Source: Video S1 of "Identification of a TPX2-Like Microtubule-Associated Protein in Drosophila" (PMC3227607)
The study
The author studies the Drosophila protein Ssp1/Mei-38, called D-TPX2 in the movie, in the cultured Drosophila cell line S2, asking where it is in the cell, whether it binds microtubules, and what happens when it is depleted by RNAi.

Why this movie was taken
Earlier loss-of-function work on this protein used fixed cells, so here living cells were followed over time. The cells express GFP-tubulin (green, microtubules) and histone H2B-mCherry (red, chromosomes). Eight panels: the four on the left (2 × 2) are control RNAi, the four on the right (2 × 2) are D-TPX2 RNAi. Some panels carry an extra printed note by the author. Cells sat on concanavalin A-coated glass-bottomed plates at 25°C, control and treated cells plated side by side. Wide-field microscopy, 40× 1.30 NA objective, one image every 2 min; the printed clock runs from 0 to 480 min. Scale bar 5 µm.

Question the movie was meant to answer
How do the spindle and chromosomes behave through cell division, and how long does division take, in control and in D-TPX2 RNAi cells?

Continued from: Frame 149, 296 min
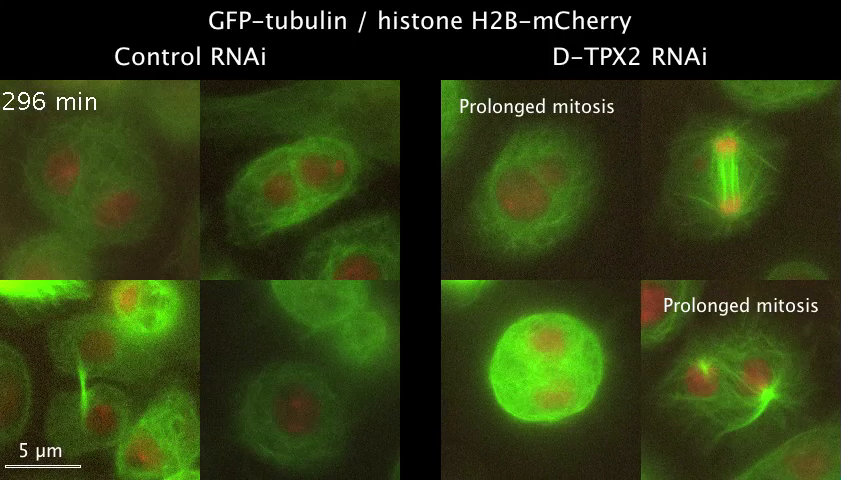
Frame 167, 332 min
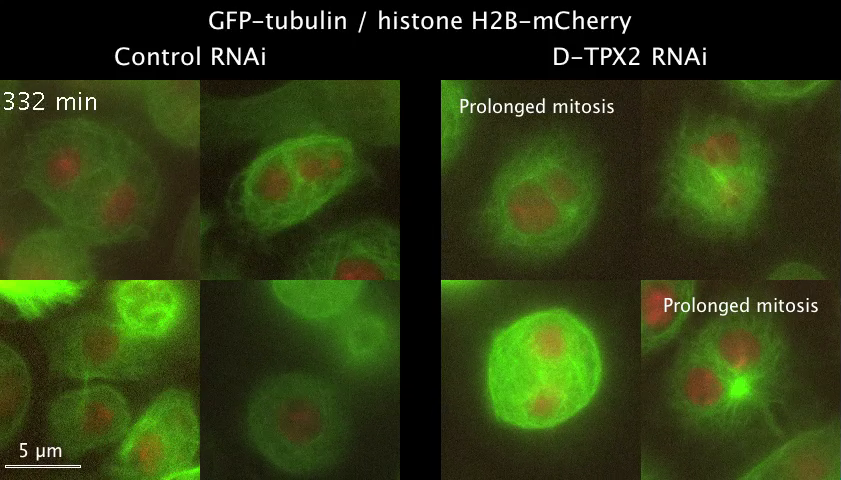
The unlabelled D-TPX2-depleted cell makes a furrow but cannot keep it. After anaphase its spindle elongates and the central-spindle bundles draw together by 302 min. By 308-310 min the cortex has pinched to a narrow waist, about 40% of its width at anaphase, flanked by two bright tubulin tufts, probably a young midbody. Ingression therefore took about 14 min, a little faster than the 18-20 min of the first control. The waist then rewidens from 312 min and is back to its starting width by about 320 min, the bundle loosens, and by 332 min two nuclei sit close together within one rounded outline. The contractile machinery evidently worked, and the later step of anchoring the furrow to the midbody probably failed. Controls failed similarly, so a shared cause such as strong adhesion is likelier than the RNAi.

In the labelled cell that had been delayed, the two centrosomal foci converge between the nuclei and merge into one strong aster by 314 min, probably through dynein pulling. A shared microtubule system supports failed division, leaving extra centrosomes.

The third control keeps two bounded daughters as its bridge shrinks to a short remnant, so it is the clearest success so far, although abscission is unproven. The other labelled cell remains in interphase.

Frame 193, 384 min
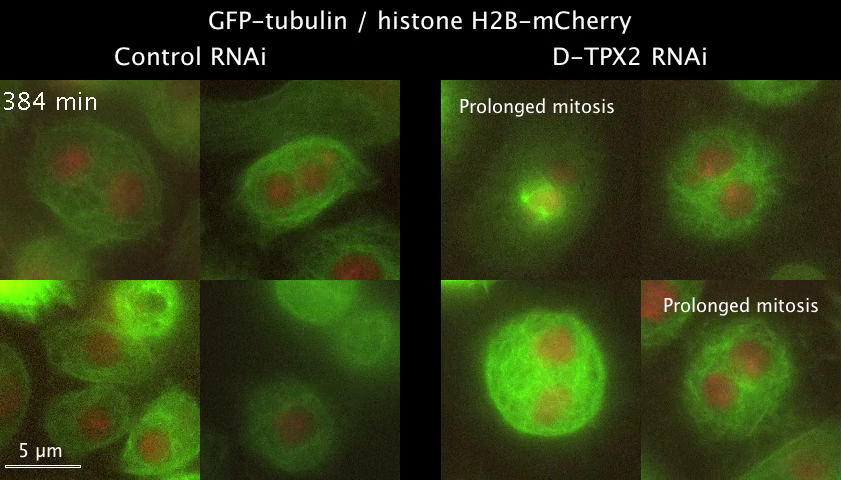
The second labelled D-TPX2-depleted cell has finally entered mitosis, probably with too many centrosomes. A tubulin focus appears beside its large nucleus by 350 min, and a bright bundle lies between its two nuclei at 358 min. From about 368 min three or more compact foci lie over and then around the chromatin while the cytoplasmic array fades. Tubulin floods the main chromatin area at 382 min, suggesting a permeable envelope, while the smaller chromatin body stays outside. Mitosis should be timed from there. An earlier failed cytokinesis could explain both the second nucleus and the extra centrosomes, and clustering those centrosomes might itself slow division, confounding any delay blamed on the RNAi.

In the previously delayed cell, the merged aster fades from 350 min and is gone by 376 min, leaving a meshwork, probably because its centrosomes shed nucleating material in interphase. The third control's bridge is no longer distinguishable, favouring abscission. The other binucleate cells do not re-enter division.

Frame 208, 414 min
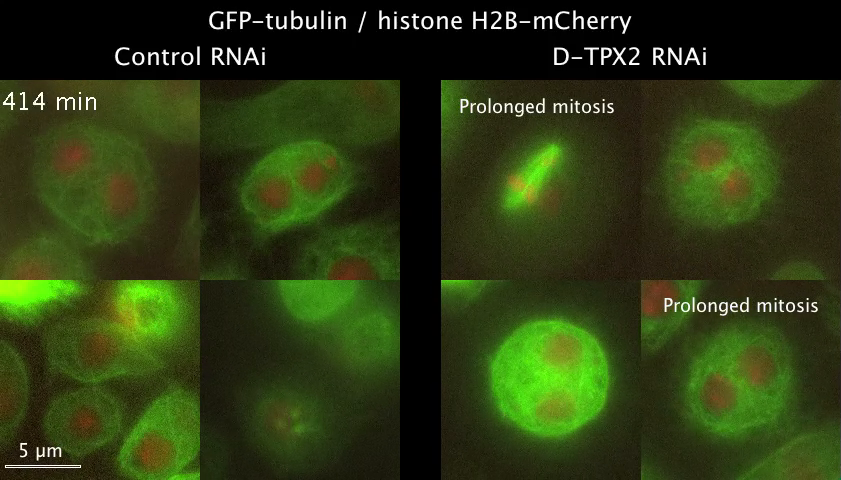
The second labelled D-TPX2-depleted cell has turned its multiple centrosomal foci into one bipolar spindle but has not aligned its chromosomes. The foci merge into a radial microtubule mass over the chromatin at 388-394 min. This mass elongates from 400 min, and by 404 min it is a narrow spindle with two tapered poles, fast enough that tilting from end-on may contribute. Extra centrosomes were therefore probably clustered within about 20 min, and no third pole is visible. The spindle then swings steadily, probably through cortical pulling on astral microtubules. Chromatin lies near both ends at 408 min; at 414 min an off-centre band has formed with a clump still near the farther pole, which should keep the checkpoint active. The pale body outside is still uncaptured. At about 32 min, mitosis is still within the control range of 18-38 min.

The last control cell to divide is now in late prophase. Several tubulin foci brighten around its nucleus from 394 min; by 414 min its cytoplasmic array has faded and short microtubule tufts flank patchy chromatin. Tubulin has not clearly filled the nuclear area, and no spindle is resolved, so its envelope is probably still intact. The other featured cells stay in interphase.

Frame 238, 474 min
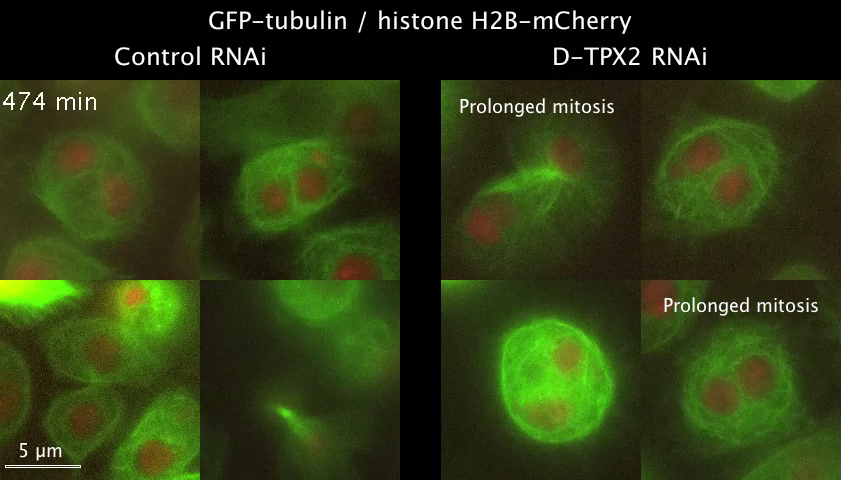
The second labelled D-TPX2-depleted cell aligns late and then divides its chromosomes. Most of its H2B-mCherry forms a plate nearer one pole, as in the other delayed cell, but chromatin lingers near the farther pole until about 440 min. The plate splits at 450 min, 68 min after entry, probably once the last kinetochores attached. The pale body outside never joins the plate, so it probably carries no checkpoint signal. A tubulin focus sits beyond the farther pole at 444-454 min, perhaps a loosely attached centrosome, as one control also showed. During telophase one side of the cell indents at 456-462 min while the central-spindle bundle parts into two halves. The indentation fills by about 466 min, suggesting a partial furrow that regressed. The remaining microtubules then converge on a focus beside the upper nucleus, probably an aster.

In the last control, tubulin floods the nuclear area at 422 min. The tufts form a three-pronged assembly by 424 min, then a tapered spindle by 434 min. It reaches anaphase at 462 min, about 40 min after entry, the slowest control but still well short of the two delayed depleted cells. By 474 min its bowed bundles compact into one bright focus, consistent with furrow ingression. The other cells remain in interphase.

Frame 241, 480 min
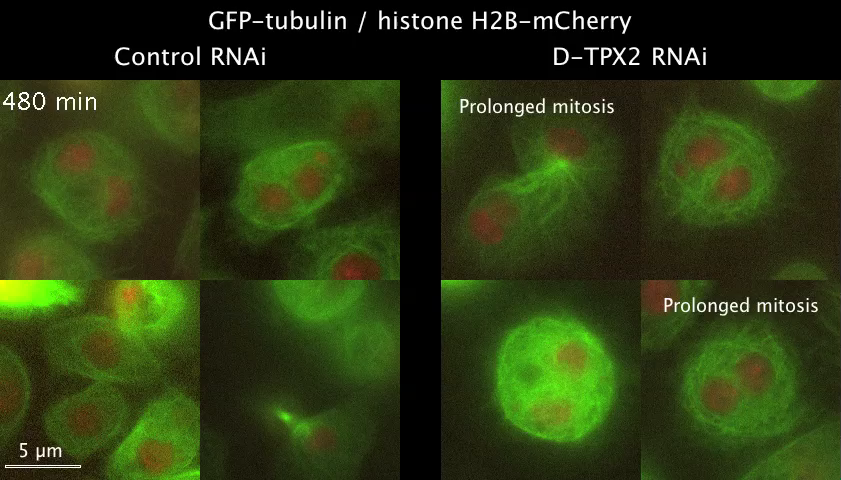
The last control cell is still compacting its intercellular bridge. Its central-spindle microtubules have shortened to a small bright focus, probably the forming midbody. A separate tubulin tuft becomes distinct between this focus and the one visible daughter nucleus by 478-480 min, probably astral or interphase microtubules regrowing. The other daughter is out of view, so abscission cannot be judged.

The second labelled D-TPX2-depleted cell is rebuilding an interphase-like array. Its dense bundle splays into curved strands converging on a focus beside the upper nucleus, probably a centrosome. A shallow notch lies beside that nucleus, but no furrow or midbody is clear. The pale chromatin body rests against the lower nucleus. The movie ends too early to tell whether the cell becomes binucleate.

The other cells do not change. Overall, the depleted cells still build bipolar spindles and segregate chromosomes. Two align late and take about 68 and 88 min from nuclear permeabilisation to anaphase, against 18-40 min in the four controls; the other two depleted cells fall within that range. These few selected cells cannot establish how often the delay occurs.

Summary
S2 cells replace their interphase microtubule network with a bipolar spindle, and the spindle checkpoint holds anaphase until kinetochores attach. All eight featured cells were seen to enter mitosis and divide their chromosomes. Control anaphases began at about 70, 82, 266 and 462 min. In the depleted cells they began at about 38, 254, 296 and 450 min.

D-TPX2-depleted cells still made asters, bipolar spindles, kinetochore-fibre-like bundles and central spindles. The two labelled cells aligned slowly, with plates nearer one pole. In one, a small chromatin body stayed near a pole, travelled to the plate at 240-244 min, and anaphase followed about 10 min later. In the other, polar chromatin lingered until about 440 min, 10 min before anaphase. One control also had chromosomes near its poles (60-68 min), but aligned them by 80 min.

Exit from mitosis was fragile in both groups. Two controls and three depleted cells ended with two nuclei in one outline, probably after furrow regression or failure. One control gave two separate daughters; the last control and the second labelled cell were unresolved at the end.

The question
The movie answers the question partly. Spindles became bipolar and chromosomes separated in both groups. From tubulin flooding the nucleus to sister separation, the controls took about 18, 26, 36-38 and 40 min; depleted cells took about 22-24, 35, 68 and 88 min. The 166-254 min frames show the longest delay, mostly in metaphase; 382-450 min show the other; 272-296 min show a fast depleted division. Late alignment with a checkpoint delay is what weaker kinetochore microtubules would produce, and in S2 cells depletion of this protein slows microtubule regrowth from kinetochores (PMC9323100). Centrosomes sitting off the spindle tip occurred in a control (64-70 min) as well as depleted cells, so this movie does not tie that feature to the RNAi. Eight selected cells, unknown residual protein and 2 min sampling cannot give the delay's frequency or cause. The depleted cells' 54 min images and the controls' 118 min images repeat the opening ones and carry no information.

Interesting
1. Furrows regressed in controls as well as depleted cells. A control and a depleted cell both narrowed to a waist with facing tubulin tufts (88-90 and 308-310 min), then reopened, so midbody anchoring may fail, perhaps because of strong adhesion. Binucleation is fairly certain, its cause is not. Weaker adhesion, with anillin and membrane markers, would test it.

2. The second delayed cell began with a large and a smaller nucleus and entered mitosis with three or more tubulin foci, which became two poles (368-404 min). Earlier failed division may have left extra centrosomes whose clustering slowed mitosis, independently of D-TPX2. A control with about four foci also took a relatively long 36-38 min. I am moderately sure of the clustering and unsure of its effect. Counting centrosomes with a centriole marker and comparing matched cells, with RNAi-resistant D-TPX2 rescue, would separate the two.

3. Chromatin bodies outside the spindle did not block anaphase in a control (70 min) or two depleted cells (296 and 450 min), whereas anaphase waited for chromatin lying near a pole. The former may lack active kinetochores. This is a guess; imaging CID with Mad2 or BubR1 would test it.

